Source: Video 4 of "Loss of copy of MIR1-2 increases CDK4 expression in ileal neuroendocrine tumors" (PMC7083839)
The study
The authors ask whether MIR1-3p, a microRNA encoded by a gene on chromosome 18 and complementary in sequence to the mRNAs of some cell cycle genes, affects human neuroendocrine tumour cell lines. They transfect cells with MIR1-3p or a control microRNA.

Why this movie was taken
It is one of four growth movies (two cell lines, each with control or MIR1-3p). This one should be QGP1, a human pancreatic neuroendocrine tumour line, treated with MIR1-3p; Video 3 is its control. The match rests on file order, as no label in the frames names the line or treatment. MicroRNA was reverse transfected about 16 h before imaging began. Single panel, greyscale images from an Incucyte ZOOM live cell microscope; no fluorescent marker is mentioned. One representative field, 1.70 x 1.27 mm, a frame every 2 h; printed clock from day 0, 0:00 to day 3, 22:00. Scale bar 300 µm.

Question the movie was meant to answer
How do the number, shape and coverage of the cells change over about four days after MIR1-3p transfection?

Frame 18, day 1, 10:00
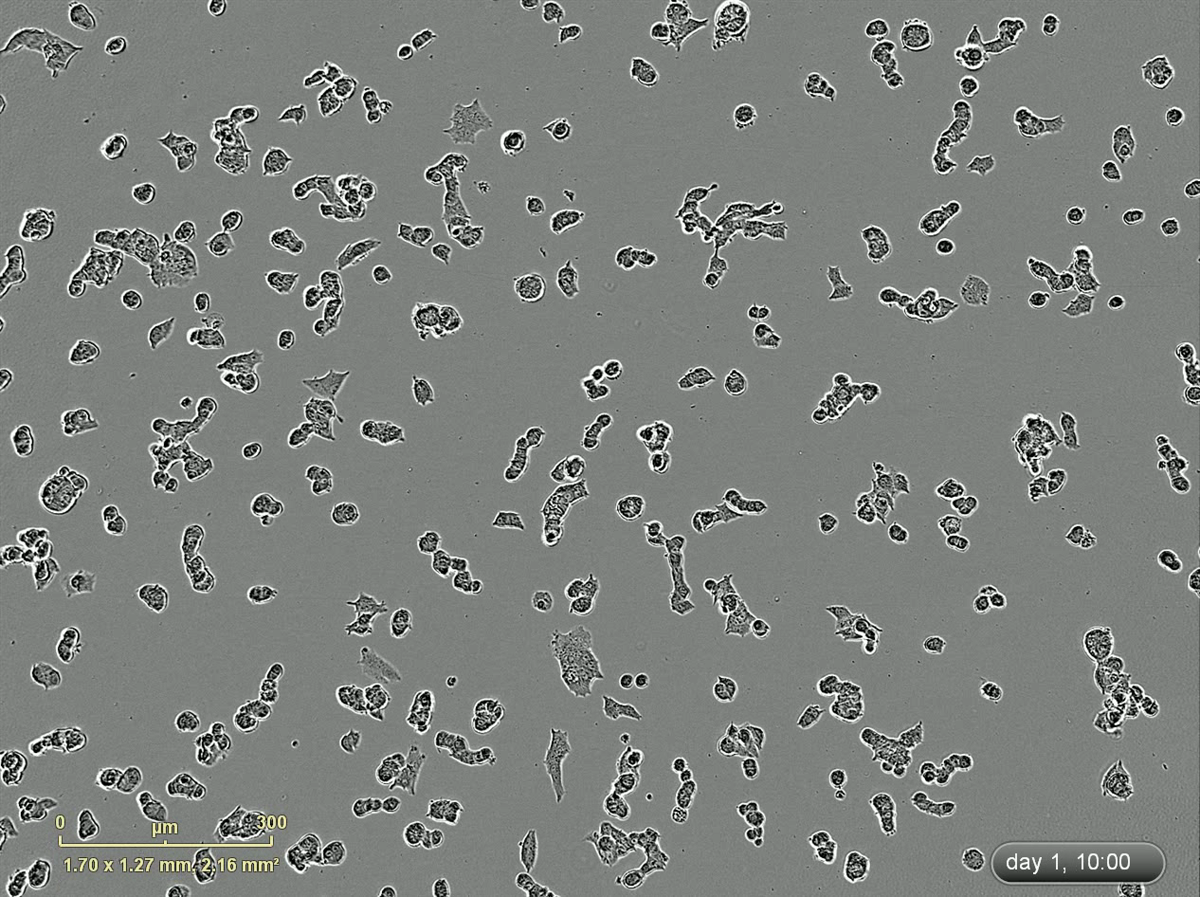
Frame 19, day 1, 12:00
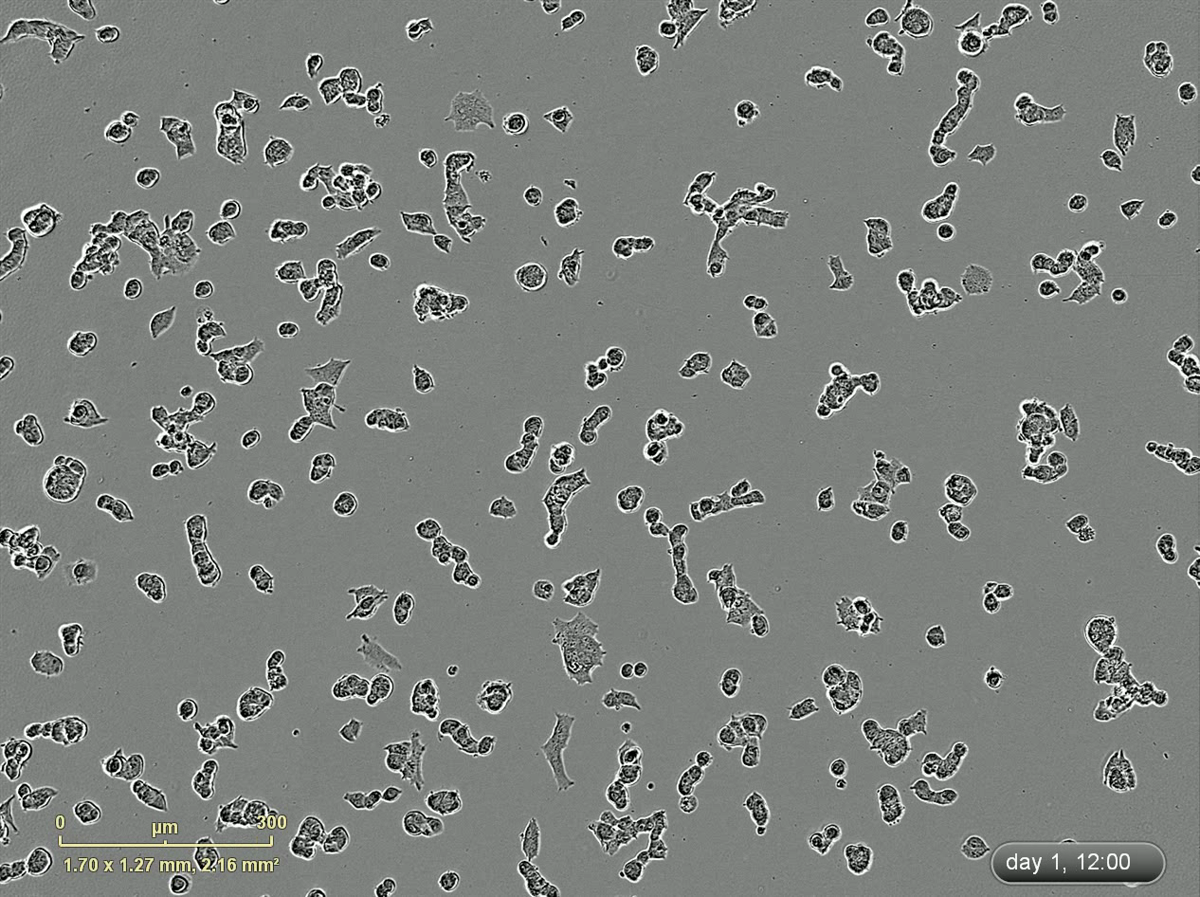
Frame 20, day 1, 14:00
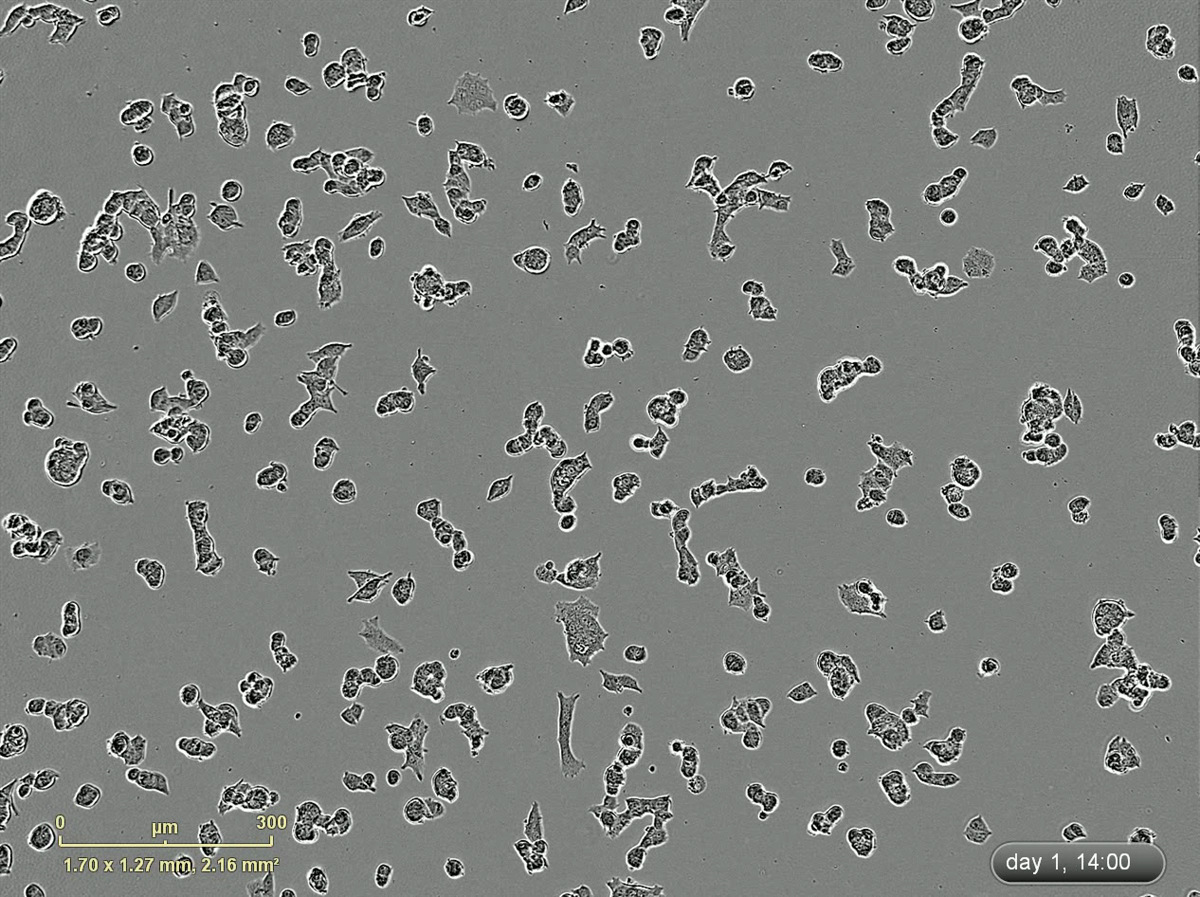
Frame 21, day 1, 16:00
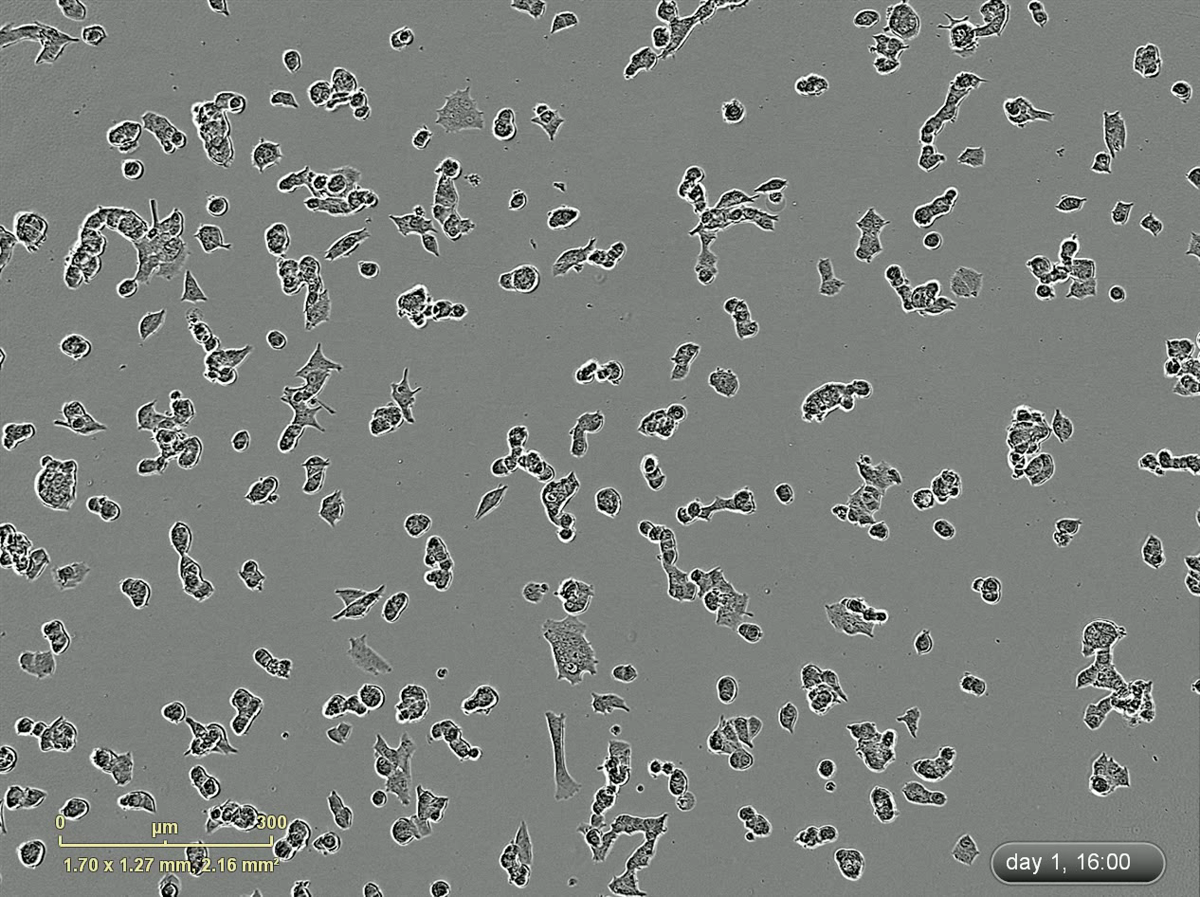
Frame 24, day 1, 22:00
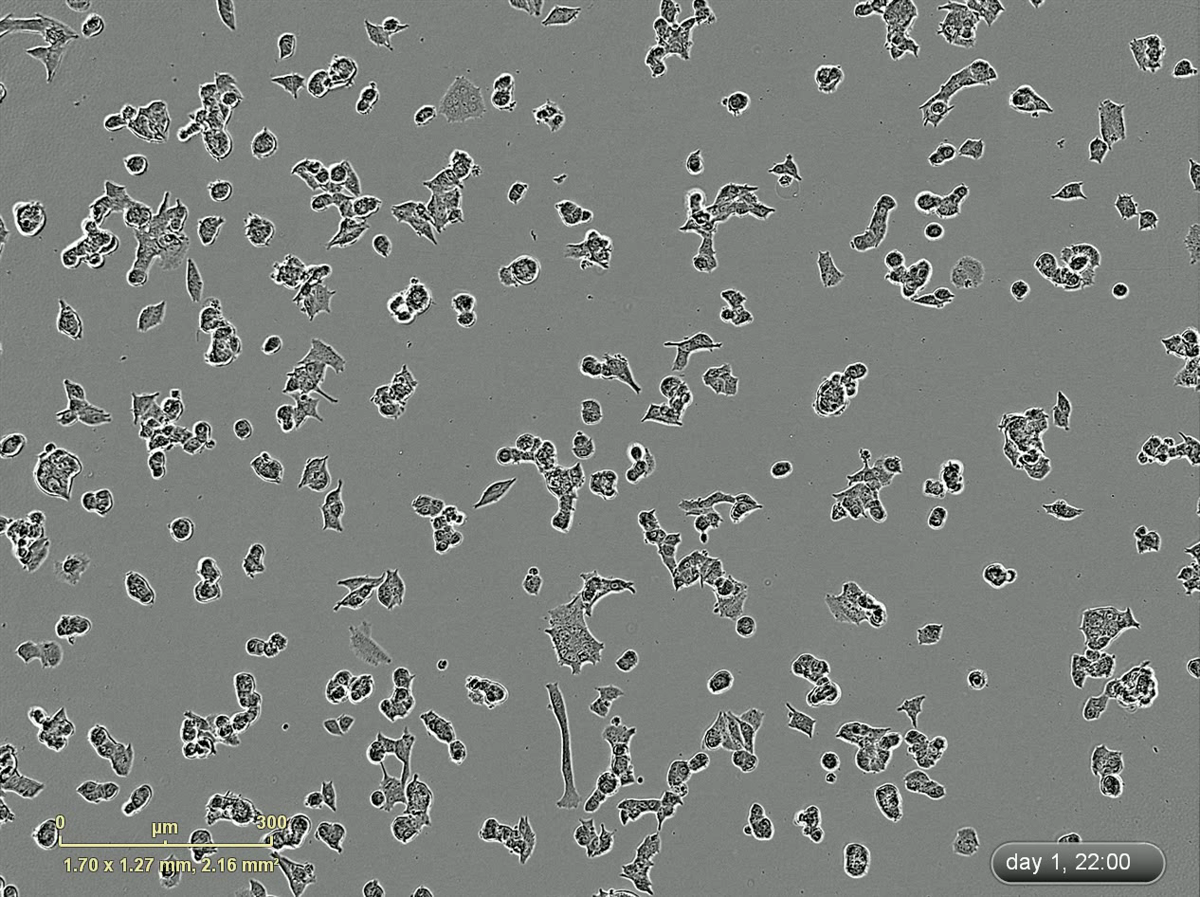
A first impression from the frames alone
Traceable isolated cells stay put for about two days or more without a visible division. The small angular cell can be found at almost the same spot in nearly every shown frame from day 1, 10:00 to day 3, 22:00, about 60 h. It changes outline but never becomes a clear group, and only at the end looks elongated or possibly lobed. The freed round cell stays one round body from day 1, 18:00 until about day 3, 12:00, some 42 h, before it meets a spread neighbour. These tracks bear on cell cycling in a way that bulk coverage cannot, because spreading and clumping do not enter. They fit long arrest or very slow cycling in living cells. The cause is inference, since QGP1 cells may cycle slowly anyway and isolated cells may be a biased sample. The round one could also hold more than one cell.

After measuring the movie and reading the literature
A seemingly undivided cell had just divided
A small cell thought to sit for 60 hours without dividing had in fact pinched in two about 14 hours before that watch began; afterwards it did not visibly divide again, and in a small count 1 of 7 isolated treated bodies divided a second time against 8 of 9 in the control movie.

What could not be tested comes first. There is no nuclear or membrane label, no cell-cycle reporter and no replicate well, so cell number inside an outline, the phase of any stop, and its cause are all inferred.

The first reader picked two bodies in the MIR1-3p movie that seemed undivided for about two days or more. I removed the stage jumps and went back to every frame. The small angular body is real: it moves about 32 µm net from frame 18 to 48, its area stays near 700-850 µm2, and no later frame shows rounding or pinching. But at frames 9 to 12, before the reader's window, it rounds up, pinches into a dumbbell and becomes two-ended, then spreads under one outline. It is a newly divided pair or a binucleate cell. What holds is that no second division is seen for about 74 h.

The freed round cell best fits a body that leaves a clump at frame 23, shows a small lobe or bleb at frames 26-27 and meets a flat cell at about frame 44. Its cell number is uncertain.

One outline does not mean one cell. In one treated body the sisters sit apart for about 22 h, join, and look two-lobed again at the end. Control sisters also reseal after a cleft.

The reader's refutation was equal durations in the control. In shuffled strips at 2 h spacing, 8 of 9 control bodies with a first division divided again after 16-22 h, against 1 of 7 treated (p = 0.009). Without doubtful calls it is 7 of 8 against 0 of 4. Only four treated bodies were followed past 22 h; none divided again in 30-42 h.

Against this, outline area grew alike in both movies, static bodies occur in the control (3 of 12), the shuffle was partly unmasked by shape and repeated tracks, and each condition is one field. The claim covers these few isolated bodies, not clumps.

The best reading is ordinary: one division about 24-36 h after transfection, then a delayed or absent next one. The paper reports lower CDK4 and phospho-RB, more G1 cells and a flatter confluence curve, and my masks show the same trend. It gives no division histories in the parts I read; those are the small addition. CDK4/6 inhibitors hold other cells in G1, and the G1 fraction of QGP-1 rises with drug combinations. Failed cytokinesis has a possible route through PRC1, but control resealing makes it unlikely. The BON1 movies were not analysed.

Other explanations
1. QGP1 simply cycles slowly: 0.1. A published doubling time is 1.54 days, but 8 of 9 isolated control bodies redivided in 16-22 h.
2. Biased sample (cells that stay isolated are quiescent): 0.3 as a part cause. The same selection in the control still gave dividers.
3. Divisions hidden in one outline: seen for the division before the window. For later ones, no dumbbell in any 2 h frame of the angular body and flat area speak against it, but without a nuclear label it is not excluded.
4. Dying or dead bodies: possible for round ones; at least two static debris-like bodies in the control. Unlikely for the angular body, which keeps changing shape.
5. Failed cytokinesis giving binucleate cells: 0.1. Control bodies also reseal after a cleft and later divide into three or four lobes; T9 shows a line between two spots.
6. Transfection toxicity or plate difference: 0.1; cannot be separated with one well each.

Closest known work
Nearest: PMC7083839 (source; passages and Figs 2-3 opened). Same cells and treatment, slower growth and G1 arrest of the population. Left as new: division histories of a few isolated cells, that is, one division and then a stall, and that sisters share one outline.
PMC8004919 (opened, passages): MEK/ERK inhibitors with ribociclib raise the G1 fraction in QGP-1; doubling time 1.54 d. Drugs and flow cytometry, no tracking.
PMC7653349 (opened, passages): palbociclib holds other cell lines in G1, with release on removal.
PMC6405482 (opened, passages): miR-1-3p lowers the cytokinesis protein PRC1 in lung cancer cells and cites work that PRC1 loss gives bi- and multinucleate cells; the passages read show no binucleation caused by miR-1-3p.
PMC3914893 (search abstract only): miR-545 targets CDK4 and cyclin D1, G0/G1 arrest.

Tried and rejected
Automatic tracking with strict merge censoring: area ratios alike in both movies, which goes against a difference; few long tracks (of 19 treated and 16 control from f18, 1 and 2 reached 40 h). Area is a poor division measure, since bodies also grow and spread. Shuffled strips from f18: 10 and 5 eligible bodies, several debris. Strips every 6 h from f7: suggested that treated cells never divide; 2 h frames showed that this missed the first division, so that reading was dropped. Second strip set: 10 treated, 3 control, illustration only. Another candidate for the angular cell, in the lower centre, was rejected because it becomes separate pieces by f33-34.

